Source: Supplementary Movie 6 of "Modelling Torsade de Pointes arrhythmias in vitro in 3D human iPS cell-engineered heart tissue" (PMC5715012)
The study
The authors build multi-layered cardiac tissue sheets from human iPS cell-derived cardiomyocytes mixed with mesenchymal cells, lay them on a multi-electrode array, and test how drugs that block the IKr potassium channel affect their electrical activity and beating.

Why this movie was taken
It records cell motion and extracellular field potential (EFP) simultaneously in one sheet treated with the IKr blocker E-4031 (1 µM). Top: two motion maps (Motion Vector Prediction), colour-coded for the amplitude of beating motion, contraction and relaxation alike; no colour key is given, but purple appears to be low and red high. The left map uses a higher signal threshold, the right a lower one. The 8 × 8 dot grid is the electrode array (150 µm spacing). Bottom: EFP trace (green). The time axis, in seconds, is relative to the orange arrow at 0, which appears to mark the current moment; it is not a running clock. Curved arrows are author annotations. Scale bar 1 mm. Frame interval not stated for this movie.

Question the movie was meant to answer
How does beating motion spread across the drug-treated sheet over time, and how does this relate to the simultaneously recorded EFP waveform?

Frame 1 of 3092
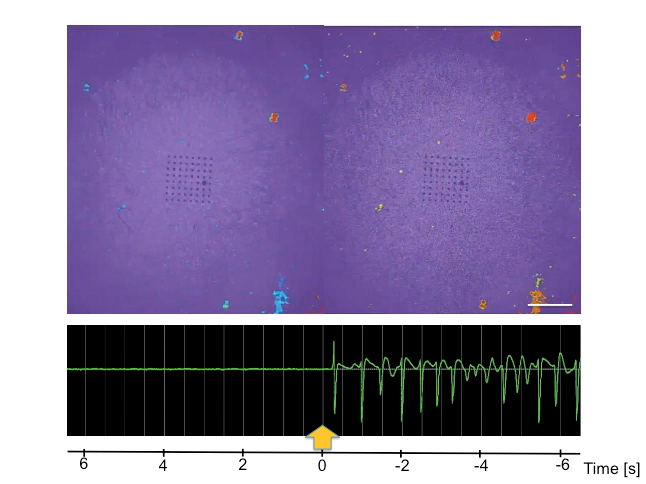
The tissue is a multi-layered sheet of human iPS cell-derived cardiomyocytes and mesenchymal cells, probably the paler rounded area several millimetres wide, lying over an electrode array about 1 mm across. Normally, an action potential passes between coupled cardiomyocytes, calcium enters, and contraction follows. Repolarization, partly through IKr, then restores excitability. The array senses local current as the EFP, and the maps show the mechanical result across the whole sheet. E-4031 blocks IKr (the hERG channel), which in other cardiac preparations prolongs action potentials and can provoke early afterdepolarizations. The experiment asks whether irregular electrical activity corresponds to an altered path of beating.

At this moment the sheet is mechanically and electrically quiet: motion is low throughout at both thresholds, and the EFP is flat at the arrow. The isolated high-motion specks are probably debris or noise. The sharp spike about 0.3 s to the right, followed by slower recovery, suggests that time runs left to right and that activity is about to begin after some 6 s of rest; scrolling will test this. The deflections there come roughly every 0.4–0.7 s and vary in amplitude and shape, as in a polymorphic tachyarrhythmia, but one trace cannot distinguish re-entry from repeated focal firing.

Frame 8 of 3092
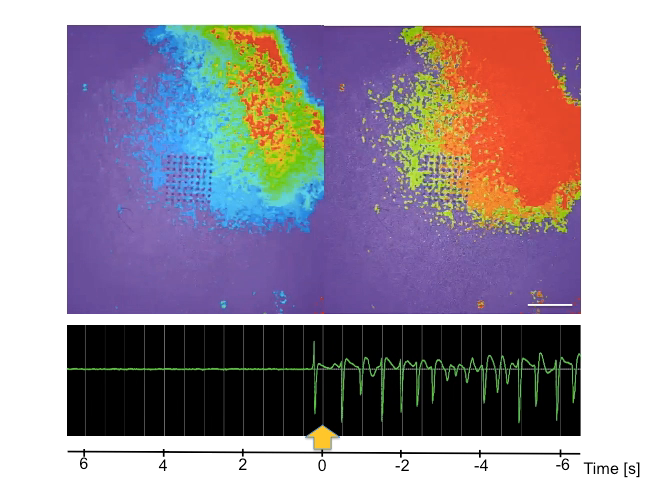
The resting sheet has begun to beat, with the strongest motion on the side up and to the right of the array and a fall-off across the electrodes to still tissue beyond. The trace has scrolled left, confirming the time direction, and its first sharp spike is now about 0.2 s past. Motion and field potential therefore start together to within a fraction of a second, as expected if cardiomyocytes depolarize, admit calcium and shorten.

The wave probably entered from the strongly moving side, with the far side not yet activated. However, the motion pattern hardly changes once it appears, so its advance is not seen; weaker contraction or passive tugging could also produce this gradient. One beat cannot show re-entry. The next deflection is about 0.5 s away.

Strong motion also reaches outside the paler rounded area, so that area probably does not mark the sheet's full extent; the sharp outer limit may be a tissue edge or the wave's boundary.

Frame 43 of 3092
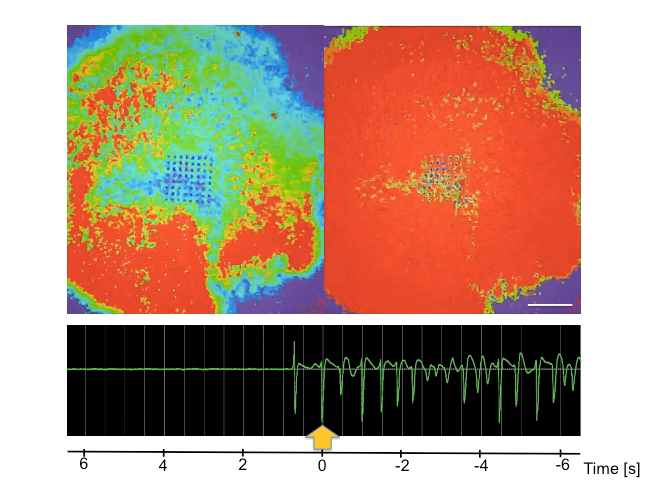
The far side of the sheet now joins the beat. Motion spreads from the side up and to the right of the array to the opposite lower side, then fades first where it began. This favours a conducted wave over weak contraction or passive tugging, since the previously still tissue later moves just as strongly.

A second sweep follows the same course. The trace advances in steps of about 0.5 s, so the earlier match between motion and field potential is coarser than I implied. Judged by those steps, the sweeps are roughly 0.3 s apart, less than the 0.7 s between the first two spikes, so they are probably contraction then relaxation of one beat. The early-starting side is now settling as the second spike reaches the arrow.

The still corners persist, so the sharp limit is probably the tissue edge. A low-motion strip near and below the array may be where opposing pulls cancel. Nothing yet shows re-entry.

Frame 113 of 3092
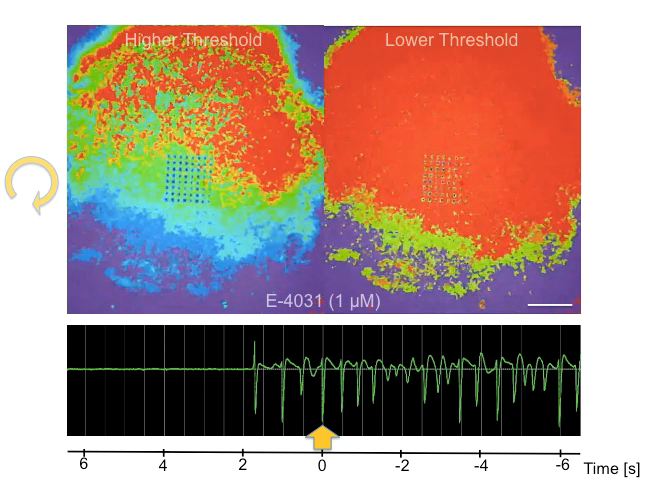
The sheet no longer beats as one sweep from edge to edge. After the second spike, the early-starting side briefly goes quiet, then moves strongly again while the far lower side is fading. This time strong motion does not cross over: the far side stays largely still for about 0.8 s, longer than one beat, while the tissue above and beside the array keeps moving, narrowing toward one flank before spreading again as the fourth spike arrives. The trace now shows spikes about 0.5 s apart, the third one smaller.

With IKr blocked, the far side is probably still refractory, so the new wave, and perhaps the one after it, blocks there. Such one-sided block can set up re-entry. However, the map shows movement, not tension, so that tissue could instead be held contracted.

The authors' clockwise arrow now claims rotation. The motion shows uneven, persistent activity, but I cannot yet follow a front around a full circuit, so repeated firing from the early side remains possible.

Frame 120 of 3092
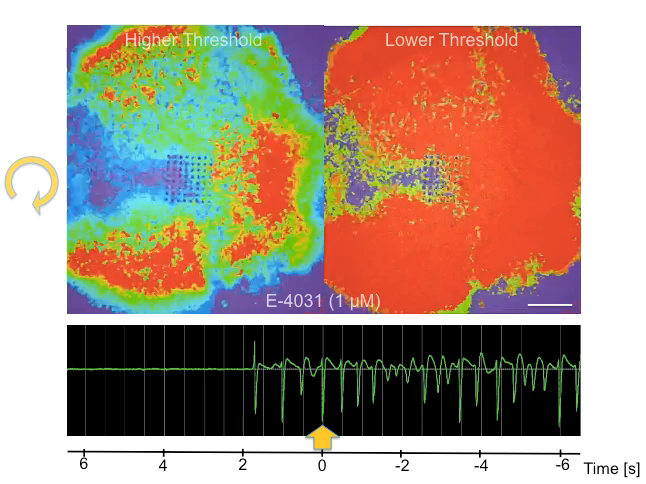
The wave now reaches the lower side it had failed to excite: that tissue goes from nearly still to strongly moving, the flank to the right of the array keeps moving, and the upper sheet weakens. A quiet wedge opens on the left flank and reaches into the array. All this happens within about 0.1 s, a quarter of a beat, so the wave's path between the two states is not resolved.

The least-moving tissue has shifted from below the array to its left, which is clockwise and agrees with the authors' arrow, so re-entry gains some support. The left flank would then be the gap still to be excited, where cells recover before the front returns. The circuit is not yet closed, and a delayed beat from the early side could look similar, as could relaxation, which the map also counts.

The earlier block was therefore temporary, as expected if the far side was refractory and then recovered. The stillness at the array could mark a pivot, but cancelling pulls remain possible.

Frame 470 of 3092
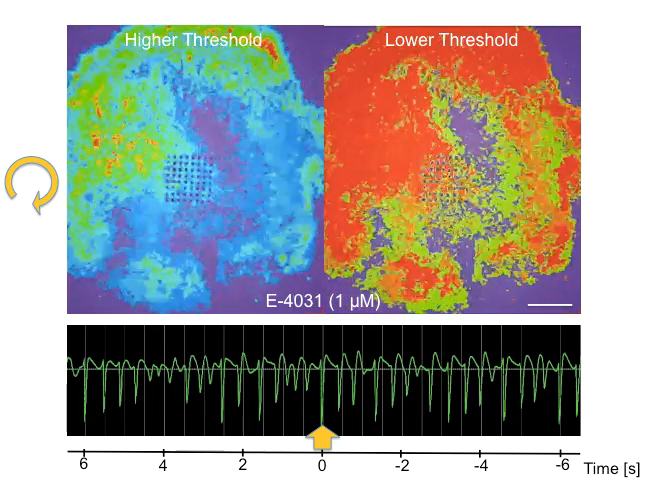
The cardiomyocytes sustain a rapid, irregular rhythm: over about 6 s the sheet never returns to the rest seen at the start. EFP deflections come roughly every 0.25–0.5 s, shrinking and then growing tall again. This fits polymorphic tachyarrhythmia under IKr block, with successive waves probably crossing the array along different paths or meeting partly refractory cells.

Motion rises and falls within each beat too fast for a front to be followed, but averaged over a beat the least-moving region drifts slowly and in order. It goes from the left of the array over the upper sheet to the right, then below, and back to the left; then it repeats this, ending below. That makes nearly two clockwise circuits of the array, each about 3 s and some seven beats long. A wandering re-entry core could drift like this, which weakens my suggestion of a fixed pivot at the array. A single repeating focus would not readily explain it, although a shifting site of conduction block might.

The generally weaker motion at this instant, with the upper left moving most, may be a phase of one beat, not a decline, as the EFP continues undiminished.

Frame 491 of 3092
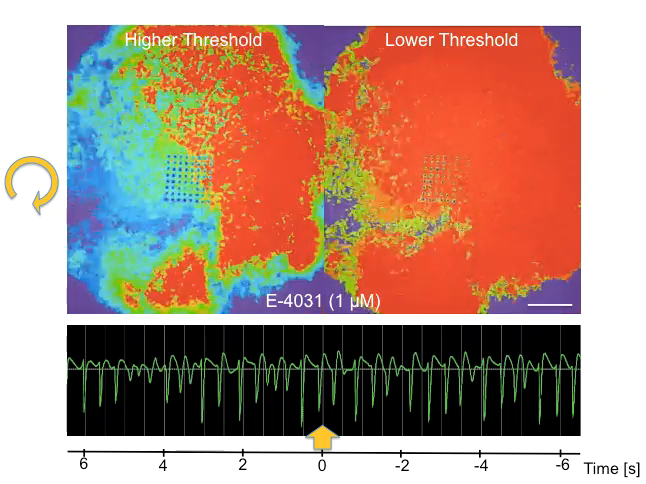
The cardiomyocytes on the right flank and along the lower edge return to vigorous movement, so the weak motion a moment ago was a phase of the beat, not failing contraction. The trace advances by only one step, about 0.5 s, taking the tall spike past the arrow and bringing the next, shorter one up to it.

The two flanks move partly out of step. The right surges while the left weakens, the upper left briefly recovers as the right edge softens, and then the right dominates again. A wave circling the sheet would produce such alternation, but contraction and relaxation both count as motion, so the two right-flank surges may belong to one beat. No front can be followed around a full circuit.

The quiet patch up and to the right of the array vanishes within about 0.1 s, too abruptly for a drifting core; it was a momentary motion minimum. The more persistent quiet zone keeps migrating, from below and left of the array toward the left edge, which continues its clockwise course.

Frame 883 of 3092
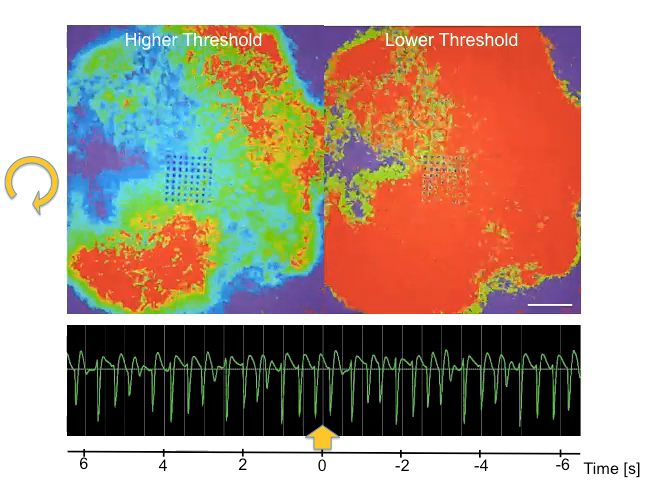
The cardiomyocytes have settled from a disorderly rhythm into a patterned tachyarrhythmia. Over about 6.5 s the EFP comes in groups of three or four spikes roughly 0.4 s apart, usually shrinking within a group before a longer gap and another tall spike. This regrouping corrects my picture of simply irregular beating.

The motion becomes repetitive too, and now its order is clear. From beat to beat the least-moving region passes from the left flank over the upper sheet, down the right flank, along the lower edge and back to the left, completing two clockwise circuits. Nearly the same sequence of maps returns after about 3.2 s, or some eight beats. The EFP groups recur about every 1.6 s, so one circuit takes about as long as two groups.

The simplest reading is a re-entrant wave whose centre wanders round the array, so that each beat reaches the electrodes from a changing direction and the spike height waxes and wanes. A fast focus with block that shifts in the same rhythm is harder to exclude than to imagine. What circulates visibly is the slow centre; the fast wave, turning once per beat, is too quick for maps 0.1 s apart to prove its sense.

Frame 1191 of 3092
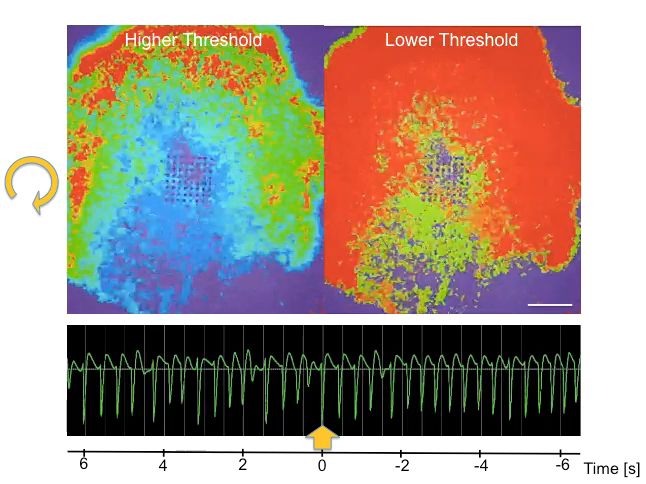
The cardiomyocytes keep up the tachyarrhythmia for about another 5 s, with a spike roughly every 0.4 s and no return to rest. Spikes still come in groups, and after each longer gap the next is among the tallest. The gap probably lets more cells recover excitability, so the next wave crosses the array more synchronously. Shrinking spikes within a group could mean partly refractory cells or a wave passing at a changing angle.

The slow circulation continues. From beat to beat the least-moving region goes from the left flank over the upper sheet and right side to the lower sheet, then round by the left and over the top once more, ending below the array under an arch of moving tissue: about one and three-quarter clockwise turns at roughly the earlier pace. This supports a wandering re-entrant centre. Mechanical balance in a sheet pulled from its rim would keep the still tissue near the middle, but would not by itself carry it round in order.

The array tissue lies at or beside the quiet region in many beats, as expected near the middle of that path. The trace ahead evens out in spacing and height after about 1.5 s, so the rhythm may be stabilizing.

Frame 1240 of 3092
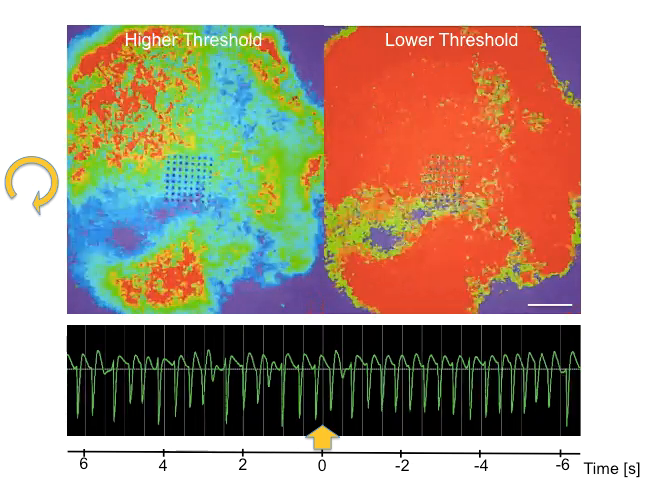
The cardiomyocytes now activate in a sequence that favours clockwise rotation. Over about two EFP spikes, strong motion on the upper sheet and right flank gives way to motion on the lower edge as the right flank quiets, and this happens twice. Each time, the lower motion enlarges and the quiet boundary ahead of it swings from the lower edge toward the left flank, its inner end staying near the array.

The quiet band may be tissue between relaxing and contracting, or an unexcited gap. The lower edge and upper left now move strongly together on either side of it; opposite sides of a rotating wave could be contracting and relaxing at once. The handover repeats slightly faster than the spikes, so both phases probably contribute, and no front visibly crosses the left flank to close a circuit.

The still tissue that lay at the array and below it a moment ago does not simply vanish. Quiet remains below and then below-left of the array and reaches the left flank within about 0.8 s, a quarter turn, so the slow clockwise migration of the centre is under way again.

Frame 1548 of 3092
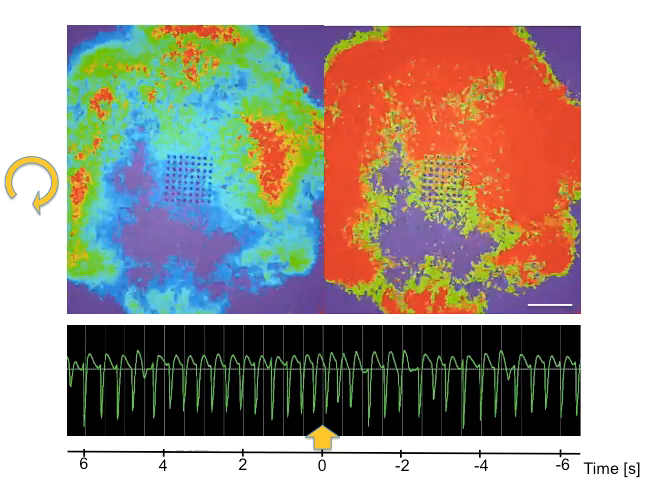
The cardiomyocytes hold a steadier tachyarrhythmia for most of these 5 s. After one small deflection, EFP spikes come about every 0.33–0.41 s with fairly even spacing and height, bearing out the stabilization I anticipated. Each wave probably crosses the array by a similar path, with cells recovering to a similar degree before the next; a stable re-entrant circuit or a regular focus could do this.

The slow circulation pauses as the rhythm steadies. The least-moving tissue first continues from the left flank over the upper sheet, then stops advancing and, for about 3 s, hovers between the left of the array and just above it while the right flank keeps moving strongly. A re-entrant centre that has stopped wandering would send similar waves past the electrodes, so the two observations fit together. If the trace comes from an electrode there, its large spikes mean this tissue is excited, so its stillness favours balanced pulls over block.

Now quiet spreads below the array as the lower sheet weakens. With longer gaps and uneven spikes just ahead on the trace, the steadier rhythm is ending.

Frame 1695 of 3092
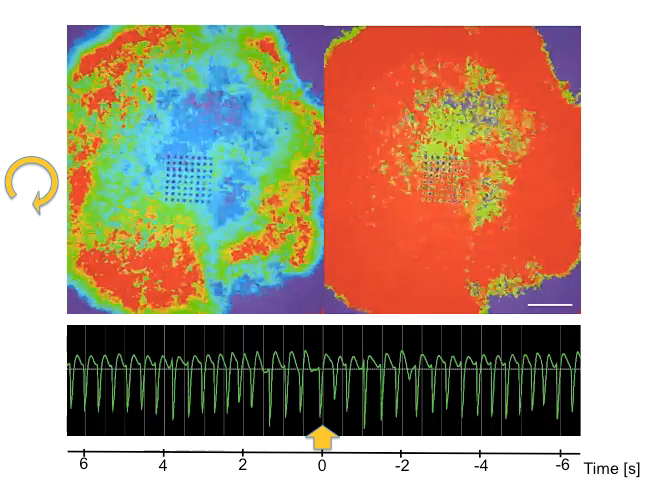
The cardiomyocytes lose their steadier rhythm, as the trace had suggested. Over about 2.5 s the EFP gives quick spikes roughly 0.3 s apart that shrink, a longer gap, a tall spike and then another gap, consistent with incomplete recovery followed by more synchronous excitation.

The movement is reordered as well, and the centre leaves the place where it had lingered. The quiet that had spread below the array first slips back to the lower right, a short counterclockwise step. It then goes along the bottom and up the left side to just above the array, while the most vigorous tissue moves round on the opposite side. This later shift is clockwise and can be followed beat by beat, so the circulation has resumed.

The array tissue at times moves moderately, so it is not permanently unexcited. A narrow quiet seam below the array now separates two strongly moving regions; it may be a line of block or of opposing pulls.

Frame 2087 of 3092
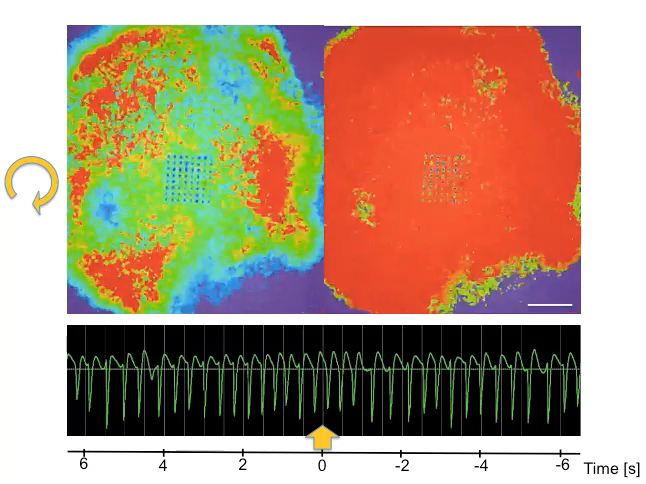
The cardiomyocytes return to a fairly regular tachyarrhythmia. Over these 6.5 s the EFP passes through tall spikes, a longer gap and one small deflection, then runs at about 0.35–0.4 s per spike, much as it did before. A re-entrant circuit might drift and resettle like this, and so might a fast focus with changing conduction block.

The least-moving tissue makes one more clockwise circuit of the array in about 3 s, from above, by the right and below, up the left side and back above. It then stops circling and lingers to the left and upper left for about 2.5 s while the spikes are most even, before quiet appears below and to the right. The pause in wandering thus again coincides with the steadier EFP, as expected if a resting centre sends similar waves past the electrodes. The array tissue is still in some beats and moves clearly in others, as now, so no lasting scar or unexcited core lies there.

The seam below the array reappears twice in the same place, running to a notch in the tissue edge, and is now gone. It is probably a preferred boundary between out-of-phase regions, though a mapping artefact is possible. Shrinking spikes and a gap about 1 s ahead suggest this regular run will be short.

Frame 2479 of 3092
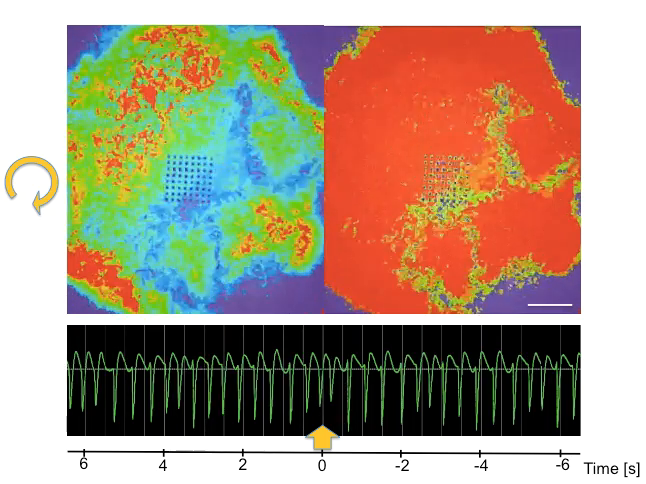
The cardiomyocytes stay in tachyarrhythmia for another 6.5 s or so, and the regular run ends as anticipated. Small EFP spikes about 0.3 s apart give way to taller ones nearly 0.5 s apart, then the rhythm quickens and slows again. Taller spikes still tend to follow longer gaps, supporting the idea that with more recovery time cells fire more synchronously.

The wandering is less orderly here. After a few beats with a large still area at and below the array, the least-moving tissue stays on the upper left and above for about 2 s, then falls back to the lower left and below, against its usual direction. In the last 2 s it again moves clockwise, up the left side, over the top and down to the right flank. A re-entrant centre that stalls, slips back and resumes would fit better than a fixed mechanical node. The array tissue comes almost to rest at some moments yet moves at others while the EFP continues, so its stillness is not lasting loss of excitation.

Now branching quiet seams divide the right flank and the tissue below the array into separate moving patches, as the trace reaches shrinking, closely spaced spikes. The wave may be fragmenting against partly refractory cells, but boundaries between contracting and relaxing tissue could look the same.

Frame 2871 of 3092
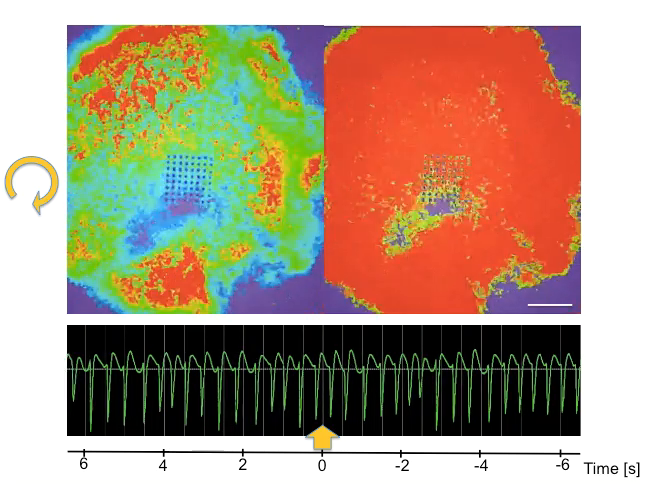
The cardiomyocytes sustain the tachyarrhythmia for another 6.5 s without rest. EFP spikes come about 0.3–0.5 s apart in short, uneven groups, and taller spikes still tend to follow longer gaps, consistent with incomplete recovery between waves.

The fragmentation I suggested did not last: about 1 s later the right flank moves as one broad region, so those seams were a brief break-up or momentary boundaries between phases.

Orderly circulation is back. From beat to beat the least-moving region passes from the right flank along the bottom, up the left side, over the top and down the right again, completing more than two clockwise circuits at about 3 s each. Now it is a tongue just below and left of the array, between strongly moving upper-left and bottom tissue. Such a band, with its inner end usually near the array, fits a re-entrant wave whose centre wanders round it. Mechanical balance near the sheet's middle may add to the stillness there but would not carry it round in one direction.

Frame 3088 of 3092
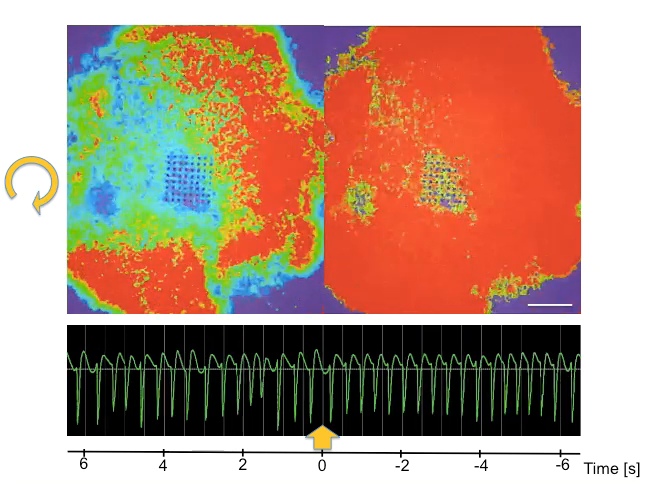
The cardiomyocytes are still in tachyarrhythmia as the movie ends, with no return to rest. Over about 4 s the EFP shrinks through closely spaced spikes to one small deflection, then grows tall with longer gaps. The trace ahead shows more than 6 s of fairly even spikes about 0.35–0.4 s apart, so another steadier run is beginning rather than termination.

The quiet region makes one more clockwise circuit: lower left, left, above, where it stays for about a second, then right, bottom, and now the array itself with a patch to its left. Its order can be followed from beat to beat, so it is not a strobe effect of widely spaced views, and it agrees in sense with the authors' arrow.

Taken together, the motion favours sustained re-entry with a wandering centre over a single fixed focus. Elsewhere, drift of one spiral wave has been proposed to make a tachycardia polymorphic (PMC10948600). The fast wave itself was not followed around a complete circuit, though, and with no untreated sheet here, E-4031's role is inferred from known IKr block.

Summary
Human iPS cell-derived cardiomyocytes, mixed with mesenchymal cells, normally pass an action potential from cell to cell. Each excited cell admits calcium, shortens, then repolarizes partly through IKr, which E-4031 blocks. Judged by trace scrolling (roughly 60 frames per second), the movie spans about 52 s. The sheet rests at first. Motion begins within 0.1 s of the start, close to the first EFP spike, and the first beat sweeps from upper right to lower left. Within about 1.5 s later waves fail to cross, and the far side stays largely still for about 0.8 s. By 2 s (frame 120) it moves again while a quiet wedge opens on the left. A tachyarrhythmia then persists to the end without rest, with spikes mostly 0.3–0.5 s apart. Averaged over each beat, the least-moving tissue circles the array clockwise, typically once in about 3 s (seven or eight beats), some nine or ten turns in all. It stalls or slips back at times, mainly around 23–27 s and 32–39 s. This fits a re-entrant wave with a wandering centre, although fast firing with shifting block is not fully excluded.

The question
The movie answers this largely for the slow behaviour and partly for each beat. Motion first crosses the sheet as a single sweep (frames 8–43), then is blocked and redirected (113–120). After that the quiet centre migrates clockwise (for example 491–883, 2479–2871), agreeing in sense with the authors' arrow. Between 8 and 20 s EFP groups recur about every 1.6 s, roughly half a circuit, and two runs of even spikes (near 23–26 s and 31–34 s) coincide with pauses in the circling. Even spacing also occurs while the centre circles, so the link is not exclusive. Tight timing cannot be given, because the trace advances in steps of about 0.5 s. Contraction and relaxation both count as motion, and maps 0.1 s apart cannot prove which way the wave turns within each 0.4 s beat. In the paper's untreated example (Supplementary Movie 3) beats come about 2 s apart with rest between them, but that is not shown to be this sheet, so E-4031's effect here is inferred.

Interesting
First, the second or third beat, rather than the first, seems to disorganize the sheet, and the first spike has a tall upward peak that later ones mostly lack, like the spikes of the unidirectional beats in the untreated example. An early beat may meet refractory far-side cells, and the wave may then approach the electrode differently. Confidence is moderate; voltage mapping with timed extra stimuli would test it.

Second, taller EFP spikes tend to follow longer gaps, but only modestly (correlations about 0.2–0.5 within 10–12 s stretches). Cells may recover more fully and fire more synchronously, or the wandering centre may change the wave's angle at the electrode. Plotting height against the preceding interval and the centre's position at all 64 electrodes, with paced controls, would separate these.

Third, a narrow low-motion seam recurs below the array, running to a notch in the tissue edge (frames 1695, 3088). Poorly coupled or mesenchymal-rich tissue there might anchor block, but opposing pulls or mapping artefacts could produce it. Confidence is low; staining for connexin 43, cardiac troponin and mesenchymal markers, with voltage mapping, would test it.

